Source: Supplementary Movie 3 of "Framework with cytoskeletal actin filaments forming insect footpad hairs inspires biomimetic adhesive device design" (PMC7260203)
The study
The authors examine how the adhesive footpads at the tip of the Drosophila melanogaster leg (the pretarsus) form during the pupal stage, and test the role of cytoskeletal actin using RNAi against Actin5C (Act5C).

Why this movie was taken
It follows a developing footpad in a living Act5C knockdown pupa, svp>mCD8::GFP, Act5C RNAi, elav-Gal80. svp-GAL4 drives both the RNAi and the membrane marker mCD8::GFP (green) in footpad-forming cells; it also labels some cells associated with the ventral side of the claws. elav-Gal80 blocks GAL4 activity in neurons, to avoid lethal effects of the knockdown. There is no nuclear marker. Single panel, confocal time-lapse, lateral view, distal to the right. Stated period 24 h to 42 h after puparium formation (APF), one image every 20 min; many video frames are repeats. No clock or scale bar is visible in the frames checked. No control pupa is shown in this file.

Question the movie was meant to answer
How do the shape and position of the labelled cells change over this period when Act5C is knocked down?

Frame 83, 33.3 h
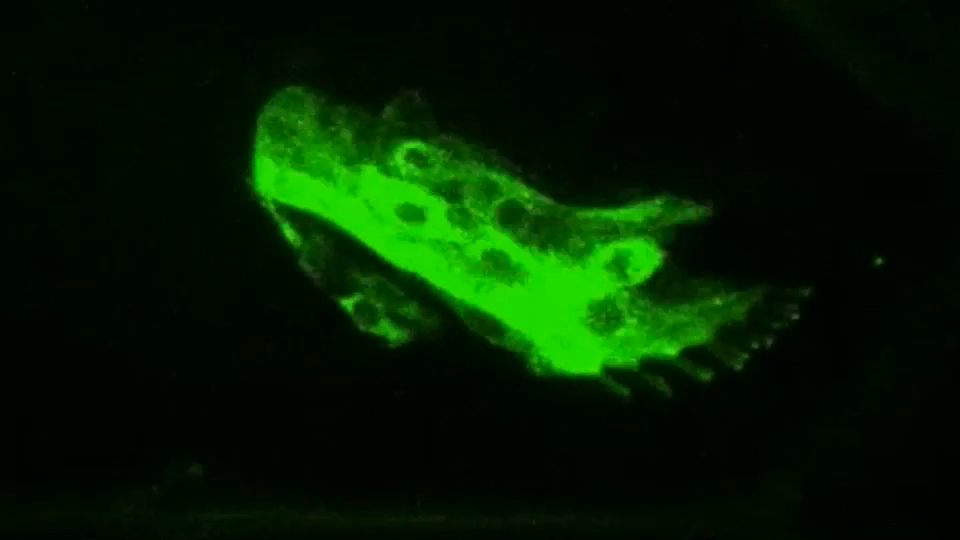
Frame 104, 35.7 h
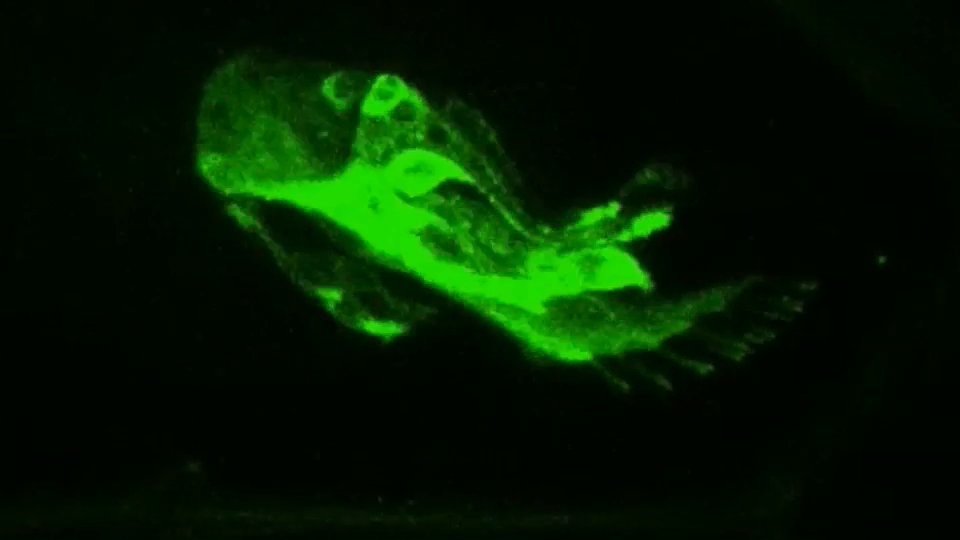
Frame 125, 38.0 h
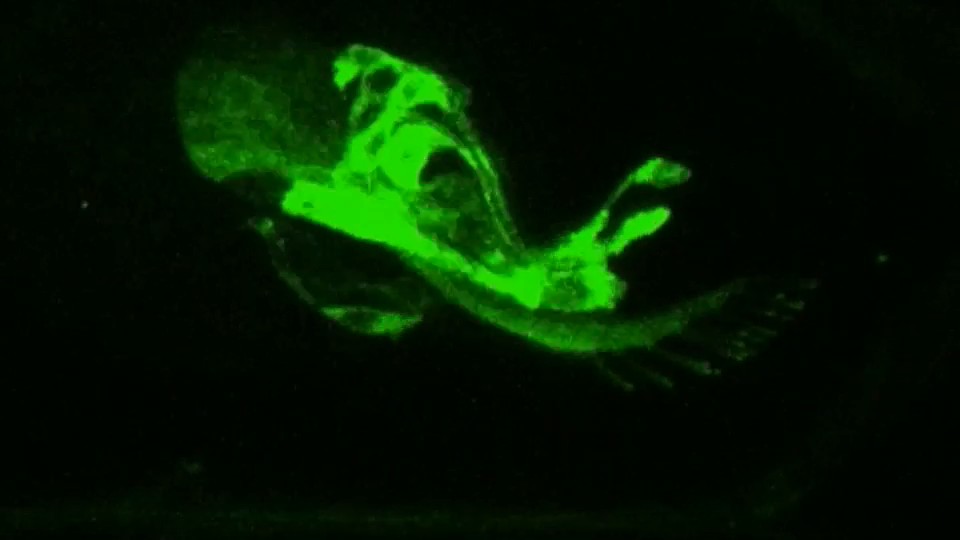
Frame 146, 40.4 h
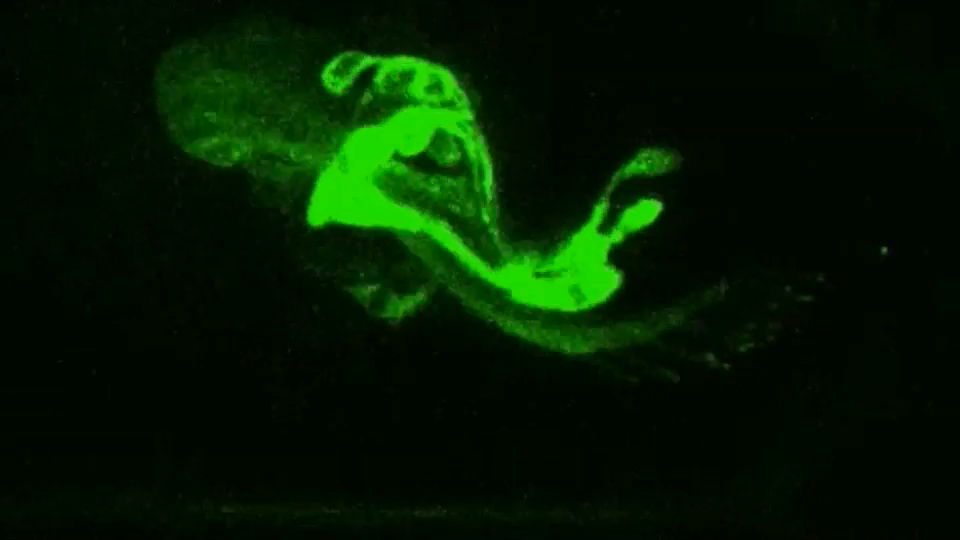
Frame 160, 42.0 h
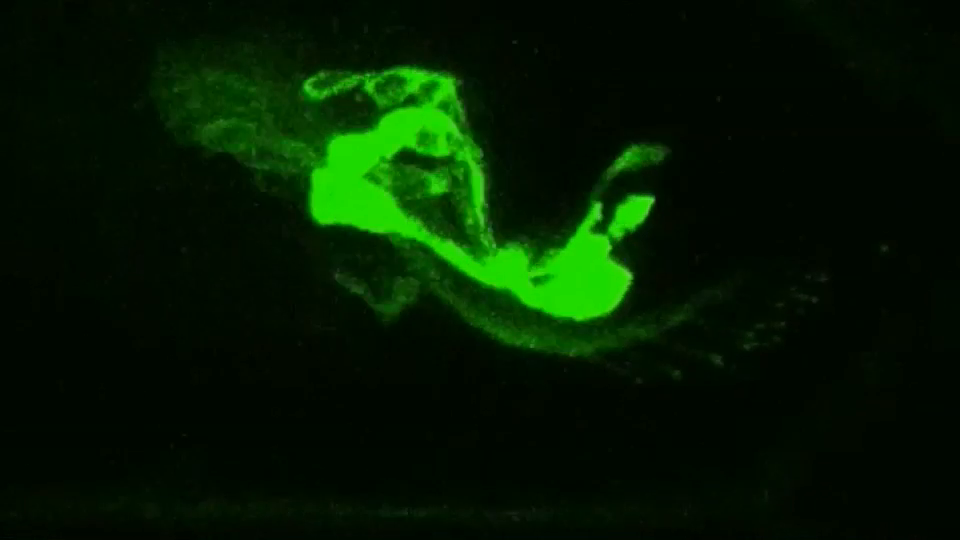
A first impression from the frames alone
Strongly labelled cells part from the proximal lobe and shorten distally, opposite to the lobe's movement. Seen: at 35.7 h a bright taper reaches the lobe's proximal-ventral corner. By 36.8-37.4 h it is a blunt end well distal of that corner, while the lobe stays put or advances. Per the notes, the control sheet is still unbroken at 38 h. Inference: an attachment under tension may have been lost, and weak actin-supported junctions could make this early. Normal sorting of a second cell type, a difference in stage or a focus change are alternatives.

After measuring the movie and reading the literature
Bright cell tail shortens beside footpad lobe
In one actin-knockdown fly pupa, a brightly labelled tail shortens and thickens beside the advancing mass of hair-forming cells without a visible tear; the one control pupa also forms a dim and a bright group, later, but does not clearly show such a tail shortening.

What could not be tested comes first. Whether cells detach, are under tension or have weak junctions needs junction and nuclear markers, stacks and several pupae. None exists in these files. There is one knockdown time-lapse and one control.

In that knockdown pupa the shape change is real. At 35.7 h a thin, strongly labelled tail runs along the ventral edge into the corner of the dim lobe of hair-cell bodies. By 36.7 h it has become a blunt, thicker end. Its high-threshold tip recedes distally by 21-37 pixels by 37.4 h and further by 39 h, while the stalk and hairs move by a pixel or less. The band near the tip doubles in thickness with almost unchanged bright area. That fits a cell drawing in its tail and rounding; cell outlines and identity are not resolved. The sharpest step coincides with a dim image, so its speed should not be read as recoil.

Parting is not shown. The lobe and bright band stay joined by label far above background in every image measured, and the lobe front does not spring back. Nor does fading explain the change: in a fixed box the lobe keeps its brightness through the event. I had first given fading a larger part.

The control gives only partial support to an ordinary explanation. It also ends as a dim lobe and a bright group, distinct by about 41-43 h, and so do the paper's 42 h panels of both genotypes. But its bright group arises chiefly by brightening in place, with an edge that moves proximally until about 41 h; a small later distal step depends on threshold. A clear tail shortening is therefore seen in 0 of 1 control.

Timing is also unresolved. The knockdown lobe is some 2-3 h ahead, but the visible distinction is 4-5 h ahead and a brightness ratio about 8 h ahead. Stage does not account for everything; clipping, display settings and one animal per genotype could.

The authors reported hair-cell retraction in both genotypes and no process effect beyond hair tips, also in answer to a reviewer. They do not describe this tail. Five searches and three other papers opened found nothing closer.

My reading is ordinary rearrangement with tail withdrawal, about 60%; a knockdown-specific change without tearing, about 15%; loss of an attachment under tension, about 7%.

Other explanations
1. Knockdown-specific tail shortening or earlier timing, without tearing: about 15%. For: absent in 1 of 1 control, and timing excess over stage. Against: n=1, different reporter set and display; authors report no process difference.
2. Attachment under tension fails through weak junctions (first reader): about 7%. For: much of the shift in one 20-min step. Against: that step falls on a dim image; label remains continuous; lobe front does not recoil; later retreat is slow. Tension and junctions untested.
3. Focus change or tail leaving the imaged depth: about 10%. For: one 2D view, frames 98 and 107 dim. Against: tip never returns to x=257, band thickens, stalk stays registered.
4. Contrast or saturation alone: about 8%. For: clipped band. Against: fixed-box lobe signal is steady through the event and the band thickens.

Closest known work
PMC7260203 (source, opened) is nearest: same cells, same movie, hair-cell retraction in both genotypes. Left as new: one bright tail shortening distally in one knockdown pupa.
PMC10119690 (opened by keyword passages): svp>mCD8::GFP footpad cells at 44 h, wild type v. narrow mutant, no difference in formation; a fixed stage, no such event in the passages seen.
PMC11611951 (opened by keyword passages): live imaging of the pupal tarsus, places claw and pulvillus formation in 27-50 h APF and defers to Kimura 2020 for pulvilli.
PMC6451353 (opened by keyword passages): tendon precursors at the T5-pretarsus joint, different cells.
No closer paper in 5 searches.

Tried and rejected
My first draft said the lobe's dimming creates much of the apparent parting and that stage explains most of the timing; a check went against both and they are withdrawn or narrowed. It also said the control goes through the same separation; only the end state and brightness divergence match. Band kymograph and 120-160 thresholds flicker or miss the thin tail; replaced by a check. First control front tracker crashed; its replacement fails after 42 h. Debris speck was unusable as drift reference after about 33 h. No micrometres given: movie has no scale bar.

